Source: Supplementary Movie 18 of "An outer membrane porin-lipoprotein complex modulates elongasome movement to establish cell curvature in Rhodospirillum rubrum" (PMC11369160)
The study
The authors ask how R. rubrum, normally a curved bacterium, sets its cell shape. They delete or alter envelope proteins, including the lipoprotein PapS, and film fluorescently tagged proteins in living cells.

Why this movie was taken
It belongs to a set following the elongasome, the protein complex that builds new cell wall as the cell lengthens, in cells with and without PapS. From the order in which the text cites the movies, this one should show the ΔpapS mutant (strain SP162); the full caption was not available. The cyan signal should be mNeonGreen-RodZ, a tagged membrane protein that is part of the elongasome. There is one panel with one cell; the grey line appears to be the cell outline. The printed clock runs from 0 to 19 s, with images 1 s apart. The white scale bar has no printed length. The exact microscopy mode is not certain.

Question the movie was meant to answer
Where is the RodZ signal in a cell without PapS, and does its position or brightness change over about 20 s?

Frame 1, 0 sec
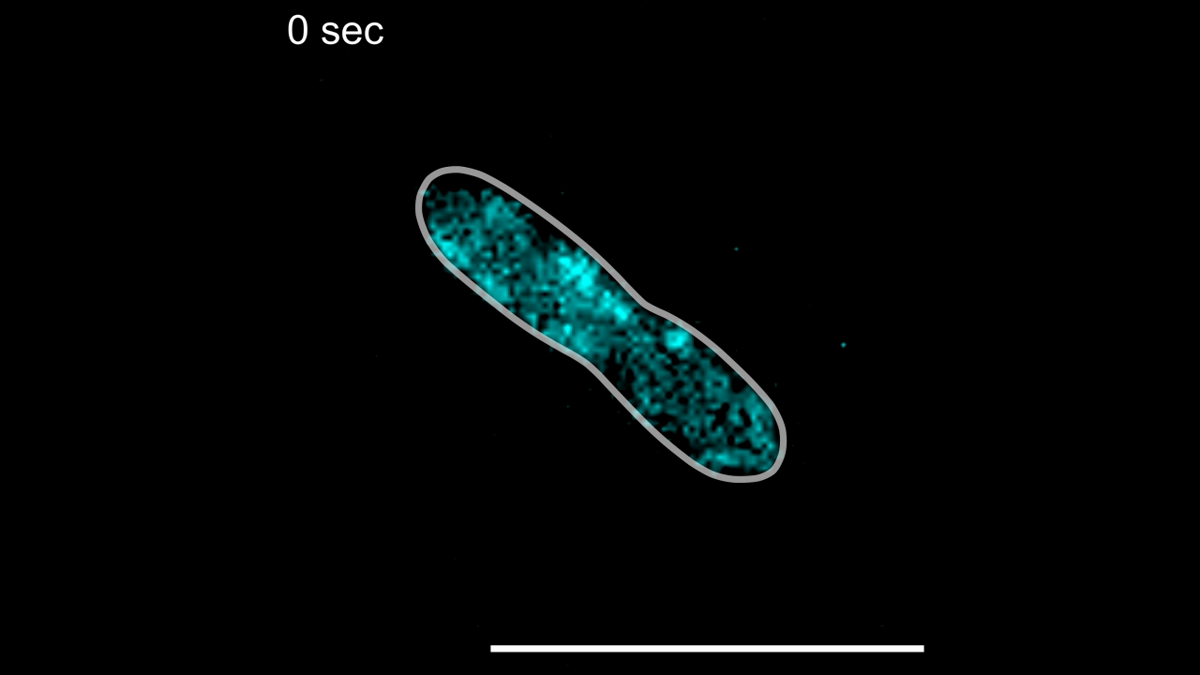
This is a ΔpapS cell of R. rubrum, assuming the movie order is read correctly, with mNeonGreen-RodZ reporting the elongasome. In other rod-shaped bacteria, RodZ spans the inner membrane and couples cytoplasmic MreB filaments to the enzymes RodA and PBP2, which build peptidoglycan. Wall synthesis itself drives these complexes around the cell, typically at tens of nanometres per second, so 20 s could reveal short displacements. Where they work, and for how long, helps decide whether the wall grows straight or curved. The experiment asks whether losing the lipoprotein PapS alters that placement or movement.

The cell is nearly straight rather than curved, as might be expected if PapS is needed for curvature, and its outline narrows near the middle, so it is probably dividing. RodZ occurs throughout both halves but unevenly: the strongest clusters lie along one flank beside the constriction, with a compact focus just across it and weaker patches along the opposite flank. The other half carries sparser signal. Enrichment near the constriction could mean wall synthesis before or during division, as in some other bacteria, but one frame cannot show whether these clusters are active or moving. The finest speckle may be largely noise, so the larger clusters are the ones to follow.

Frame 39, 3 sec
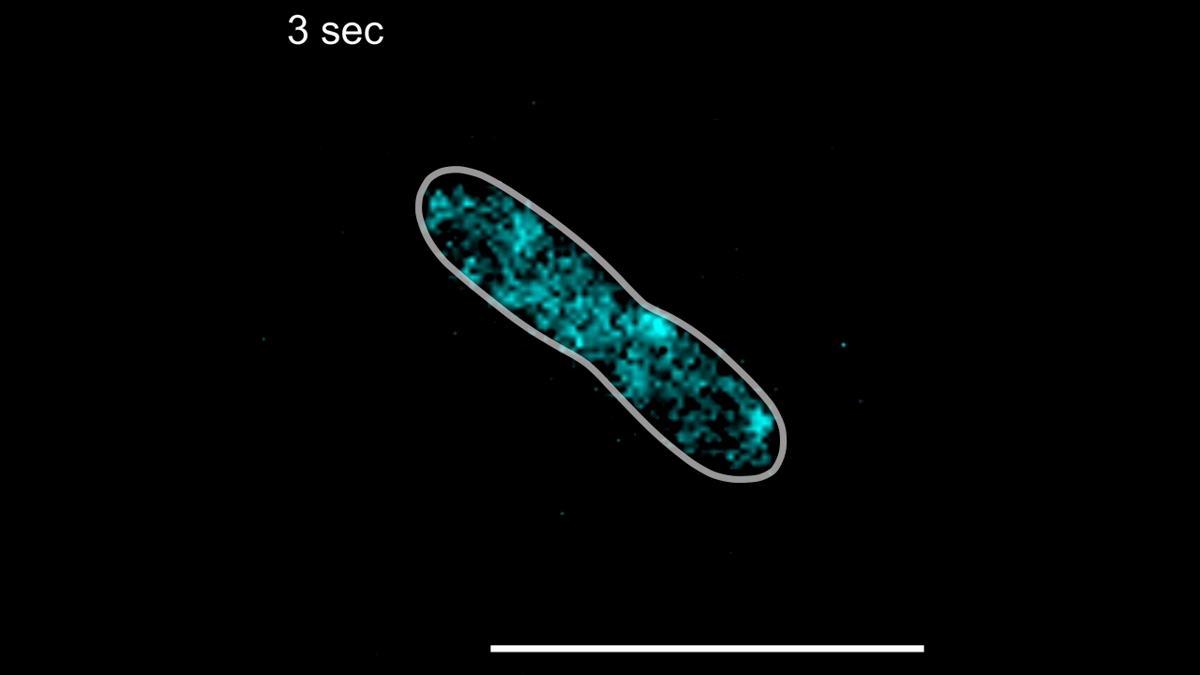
RodZ rearranges within seconds in this cell, and its strongest signal shifts stepwise toward the constriction and then just across it. The clusters beside the constriction become one dense patch by 1 s; the brightest region lies at the neck at 2 s and is a smaller focus on the same flank, just past the neck, by 3 s. Meanwhile, the compact focus first seen across the constriction fades, and a patch near that half's far pole is brighter than at the start.

If this were one cluster travelling, it would have covered about a fifth of the cell length in 3 s, mainly along the long axis. For a cell several micrometres long, that is hundreds of nanometres per second, much faster than the 10–40 nm/s, mostly circumferential movement of elongasome proteins in E. coli [PMC7089770]. More likely, RodZ is diffusing in the membrane and briefly gathering or dispersing, with noise and focus changes adding flicker. The repeated enrichment around the neck is therefore firmer evidence than any single track, though it does not show that wall synthesis is active there.

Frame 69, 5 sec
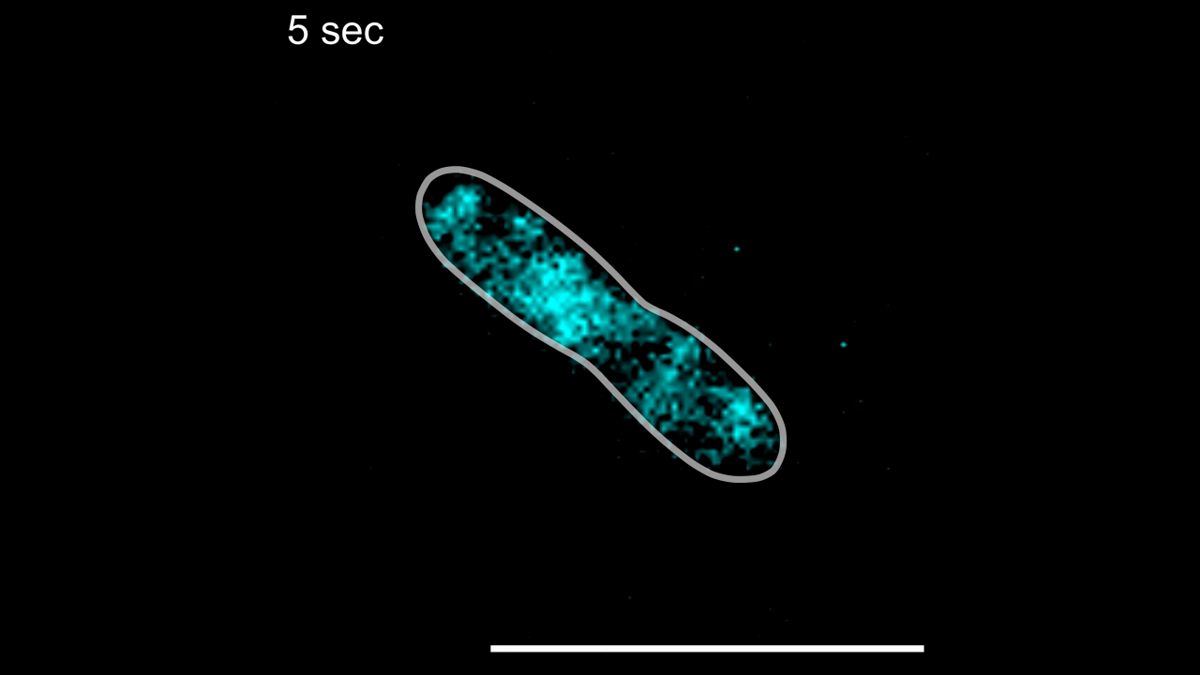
RodZ regathers on one side of the constriction instead of staying at the neck. The neck focus weakens by 4 s while a separate patch brightens in the neighbouring half; by 5 s that patch is dense and spans most of the cell's width, while the neck holds only about the cell's average signal. Because both were present at 4 s, simple travel of one cluster is unlikely. RodZ already in the membrane more probably exchanges between transient assemblies, perhaps captured by MreB filaments beneath it.

The patch near the other half's far pole dims at 4 s and a bright one is back, slightly farther from the pole, at 5 s, when RodZ also gathers near the richer half's own pole. One-second brightness alone is therefore a poor guide to assembly or loss. New protein cannot explain such rapid brightening, since synthesis and fluorophore maturation take minutes; a focus shift onto the near membrane could contribute.

Enrichment now lies beside the neck, mainly in one half, which weakens the case for septal recruitment and could instead mark sidewall growth.

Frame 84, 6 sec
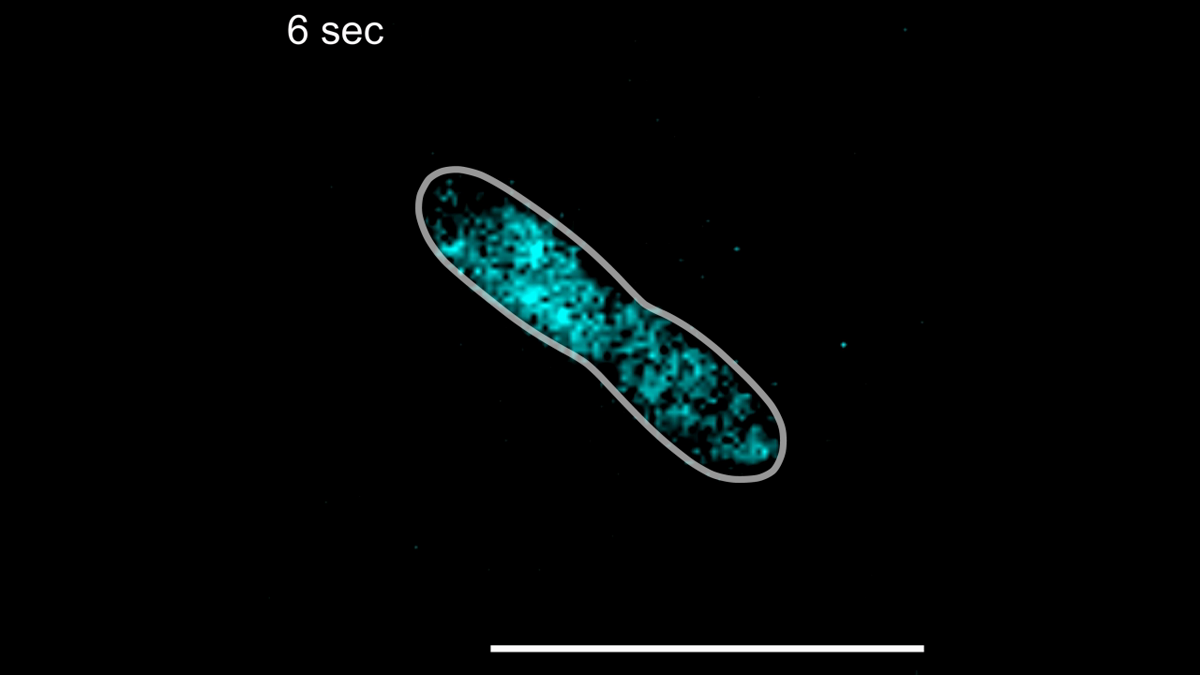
The dense RodZ assembly beside the constriction loosens within one second, leaving a broader field with a few small foci spread through the same half, some toward its middle and others nearer the neck along one flank. The cluster at that half's pole has almost gone. In the other half, the bright patch near the far pole weakens, and a dimmer one lies closer to the pole, while RodZ looks more evenly spread toward the neck.

Spreading without a shared direction fits RodZ diffusing in the membrane: known diffusion rates for bacterial membrane proteins allow a few hundred nanometres per second, probably similar to the patch size here. It does not look like an elongasome driven steadily by wall synthesis, although slower complexes could be hidden in this mobile pool, and noise or focus changes may exaggerate the loss.

The half beside the old patch remains richer in RodZ, so that imbalance is sturdier than the enrichment next to the neck that I emphasised at 5 s.

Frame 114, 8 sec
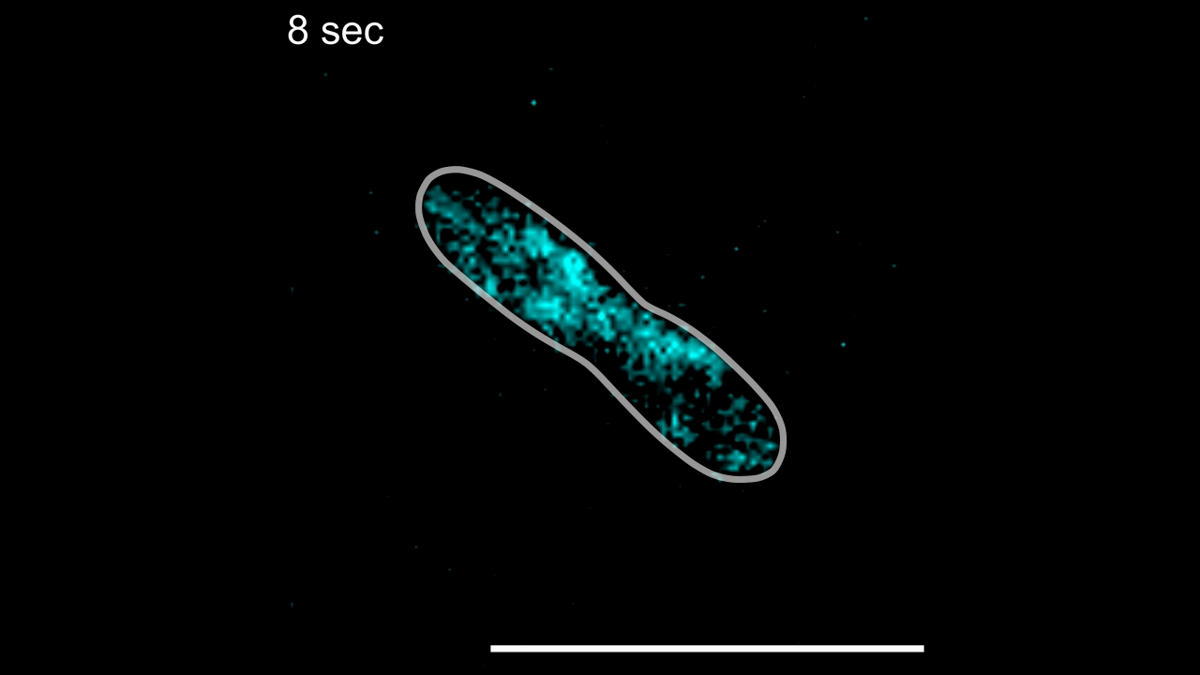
RodZ swings strongly to one flank in the poorer half of this cell, while the richer half becomes balanced between its flanks, so its sideways distribution changes as quickly as its distribution along the length. At 7 s its densest patch spans much of the width of the richer half. By 8 s RodZ in the poorer half is more than twice as strong on one flank as on the other, which is sparse, and this streak lines up across the constriction with the brightest focus of the richer half. There, however, a second patch sits on the opposite side, so the two flanks carry nearly equal signal.

Curvature needs one flank to gain more wall than the other over minutes of growth. A RodZ bias that arises within a second and is confined to one half would probably average out, which fits this nearly straight cell, but the movie does not measure wall insertion. The aligned patches could be RodZ briefly held by MreB, or a chance gathering of diffusing protein, exaggerated by noise.

The imbalance between halves dips at 7 s but returns by 8 s to about 1.6-fold, as at 6 s.

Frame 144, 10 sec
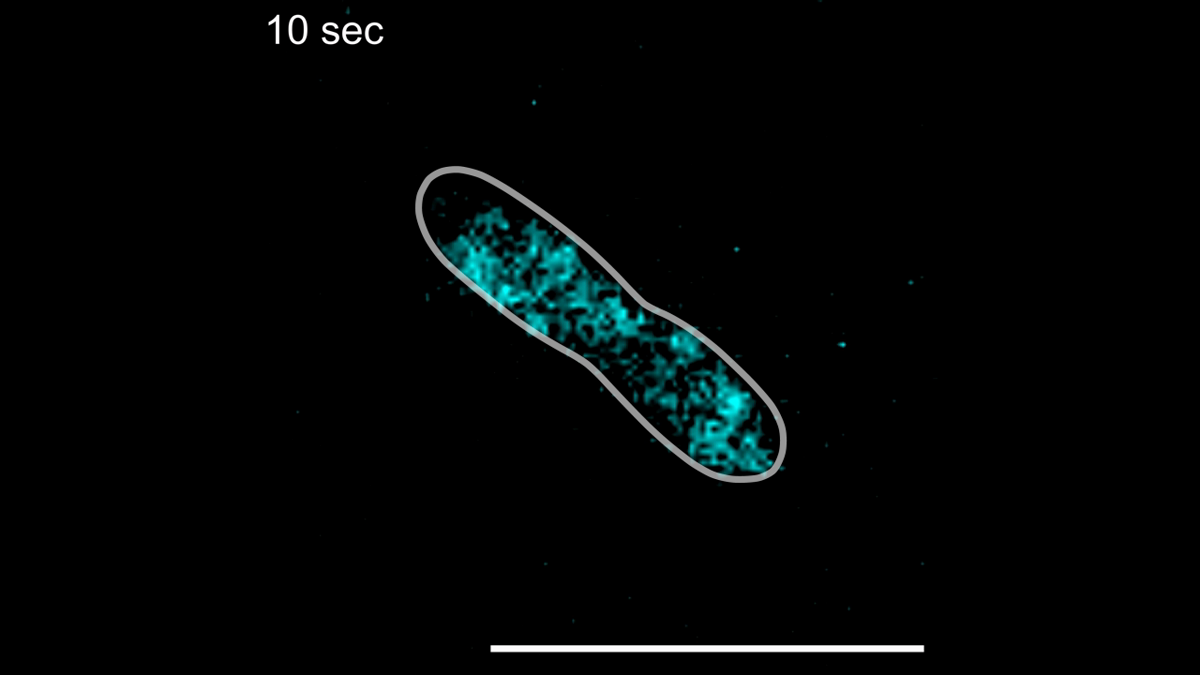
RodZ loses the one-flank alignment within a second or two, so that arrangement was transient and no lasting track for wall growth. At 9 s RodZ in the richer half forms a broad band across the cell's width, bright at both flanks; by 10 s the strongest signal there lies on the opposite flank, closer to the pole. In the other half, the flank patch persists at 9 s but shrinks to a small focus by 10 s, while RodZ gathers toward the far pole and stays there in both frames. The imbalance between halves, about 1.6-fold at 8 s, almost disappears by 10 s, so the richer half is a tendency and not a fixed state.

Gains in both halves away from the neck argue against one travelling cluster and fit diffusion with brief capture, perhaps by MreB. In E. coli, MreB avoids the poles [PMC6052060]. Here one polar cap is nearly empty but RodZ lies close to the other, so exclusion is not consistent, although a tilted cell could make the poles look different. The neck holds no special enrichment now, further weakening septal recruitment.

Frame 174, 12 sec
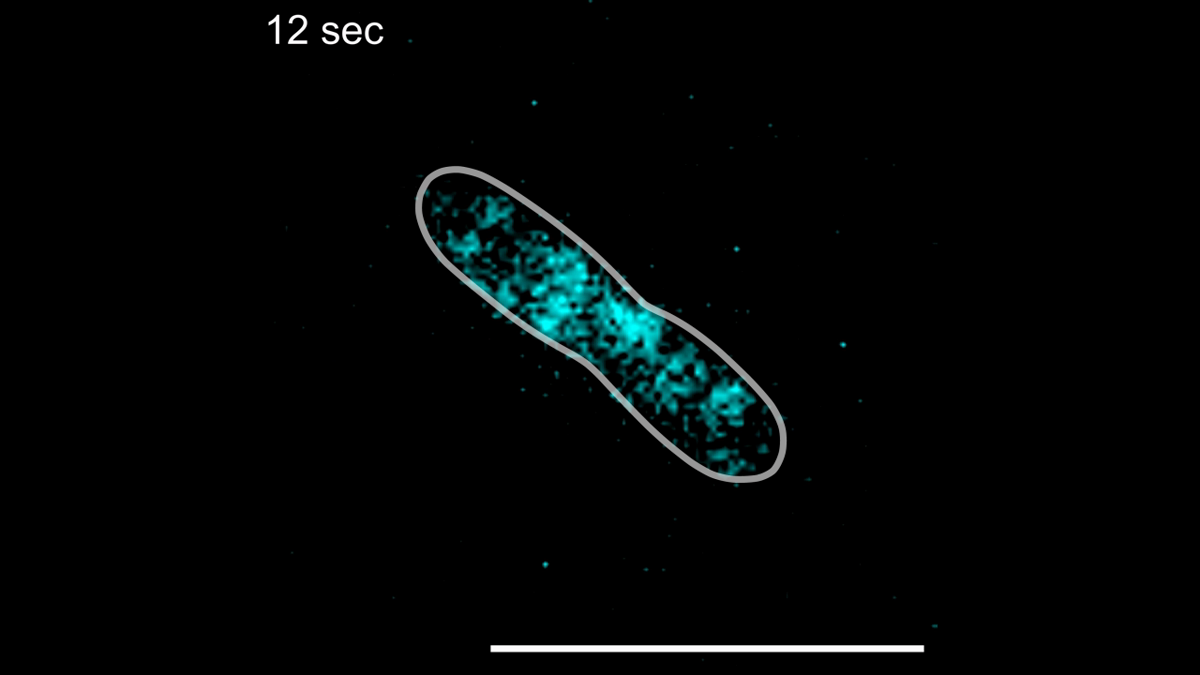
RodZ gathers back toward the middle of the cell, so the neck enrichment that was absent at 10 s recurs and should not be written off. At 11 s the neck is still sparse and the two halves carry equal signal, with a dense patch past the neck in the half that had been poorer; by 12 s the brightest RodZ lies at the neck, nearer one flank, and the imbalance between halves begins to return. If that were one patch moving, it would have covered about a tenth of the cell length in a second, again too fast for wall-driven motion. Repeated capture from a mobile pool is likelier, perhaps at a dividing site, though chance gathering is possible.

The flank patch near the other half's pole stays in place and tightens at 11 s, then disperses by 12 s, so some assemblies probably last a second or two.

The poles become alike: the previously empty cap gains only a few specks, while the end that held RodZ loses most of it by 12 s. A fixed tilt alone cannot explain that loss, and fits RodZ leaving the pole region for mid-cell.

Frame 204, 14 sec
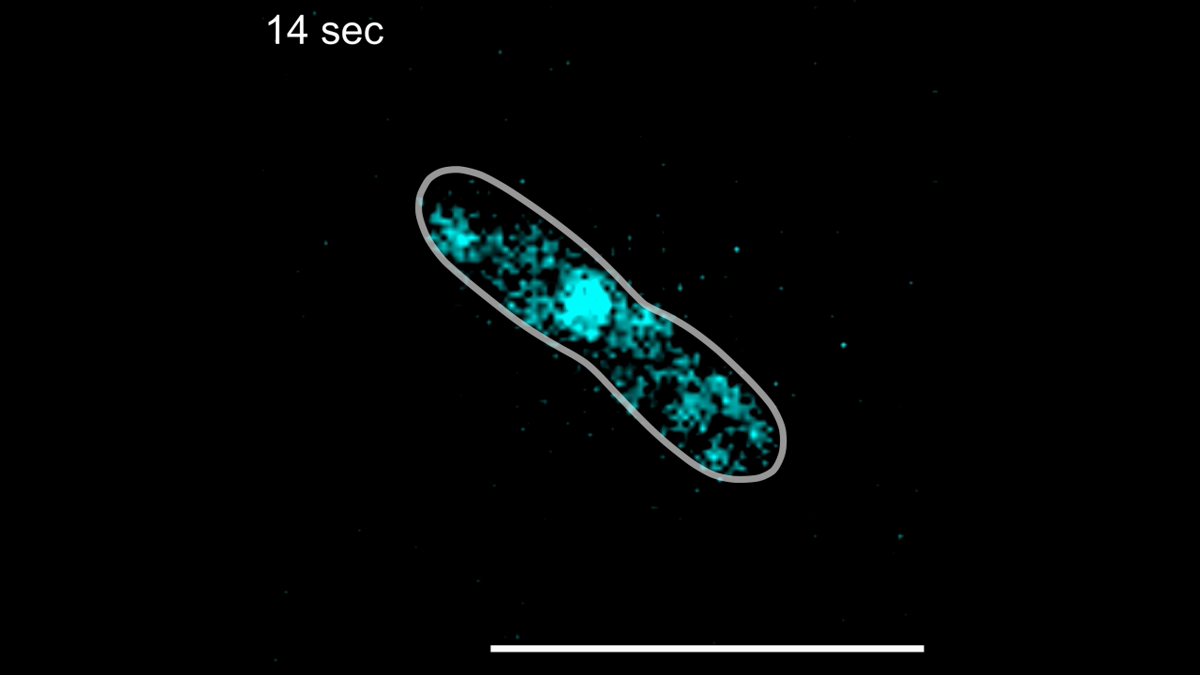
RodZ concentrates abruptly into one compact assembly in the richer half, beside the constriction, by far the strongest in the movie so far. The neck focus from 12 s has mostly dispersed by 13 s, leaving a loose cluster across the richer half and a small focus on the opposite flank past the neck. By 14 s that loose cluster is replaced by a dense, rounded spot midway between the flanks, while the small focus has gone.

Membrane RodZ may have been captured there, perhaps by MreB, because the spot forms where patches have repeatedly gathered. Yet RodZ remains scattered elsewhere and clusters near both ends, so the spot has not visibly drained the rest of the cell. Local concentration alone may not explain the jump: fluorophore blinking or a bright particle passing through focus could contribute. Persistence over the next seconds would favour a real assembly, although not necessarily active wall synthesis.

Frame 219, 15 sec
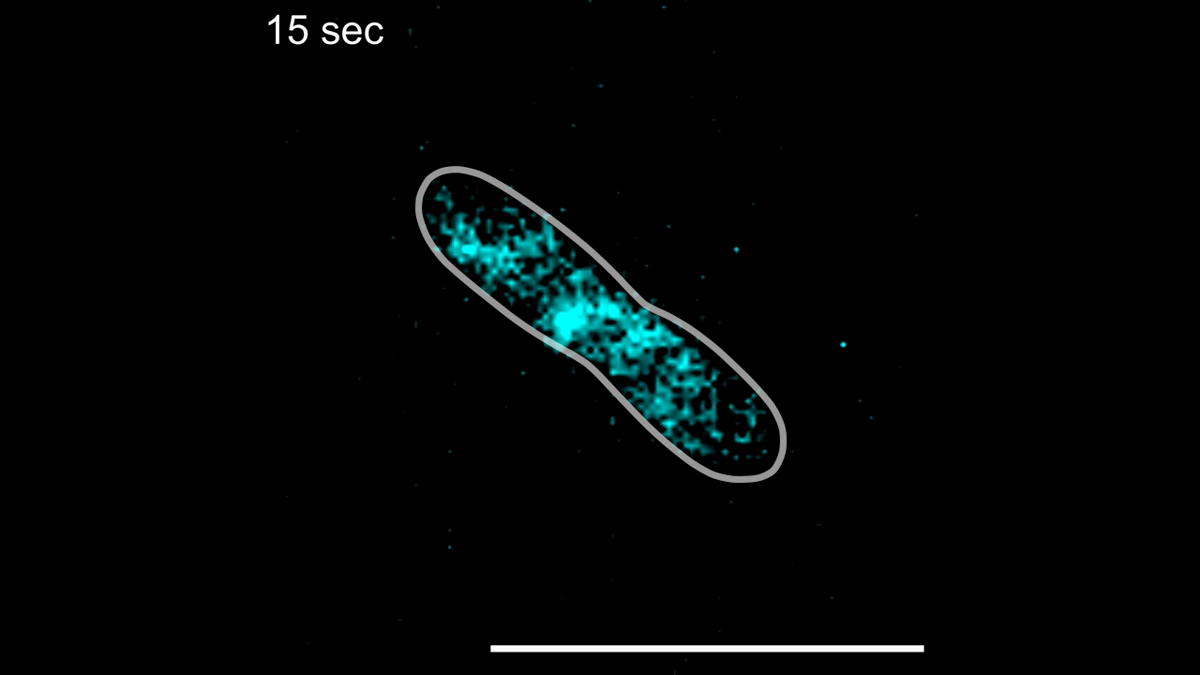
The compact RodZ assembly partly survives for another second, smaller and closer to one flank, while a looser chain of foci now runs from it through the neck into the other half. This favours a short-lived assembly shedding RodZ back into the mobile membrane pool over a single-frame flash, though a particle moving out of focus could also look like this.

If it is the same assembly, it moved almost purely across the cell, by about a third of the cell's width. That is the direction expected of elongasomes circling the cell, but probably hundreds of nanometres in one second, too fast for wall synthesis to drive. Uneven loss from the assembly could shift its centre without transport, and recapture nearby is equally possible.

RodZ also thins at the poorer half's pole while the neck fills, again shifting toward mid-cell. At the opposite end, the cluster beside the pole largely persists, so turnover is uneven along this cell.

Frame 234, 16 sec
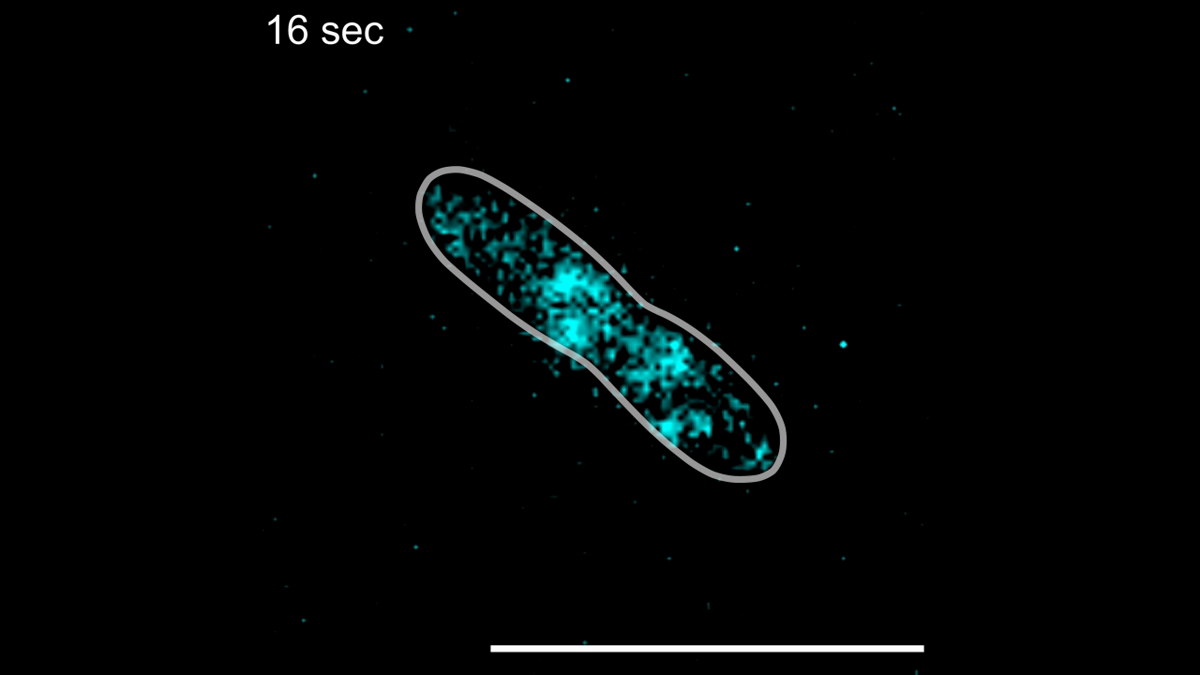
RodZ's compact assembly beside the constriction keeps weakening, which fits gradual loss into the mobile membrane pool. A looser, dimmer patch remains near the same flank at 16 s, having shifted little. A second patch of similar strength now lies toward the other flank, slightly farther from the neck.

The pair could come from one assembly spreading and being recaptured, or from independent gathering of diffusing RodZ, perhaps on separate MreB filaments. Signal on both sides weakens the idea I raised at 15 s of one assembly moving across the cell. The two patches could also be parts of one oblique hoop, but a single frame cannot show that.

The chain through the neck has broken up, and RodZ in the poorer half gathers into separate patches near both flanks, with a small focus back at its pole. The cluster beside the opposite pole, which persisted at 15 s, now disperses. RodZ therefore remains enriched on both sides of the constriction, without a stable focus at it.

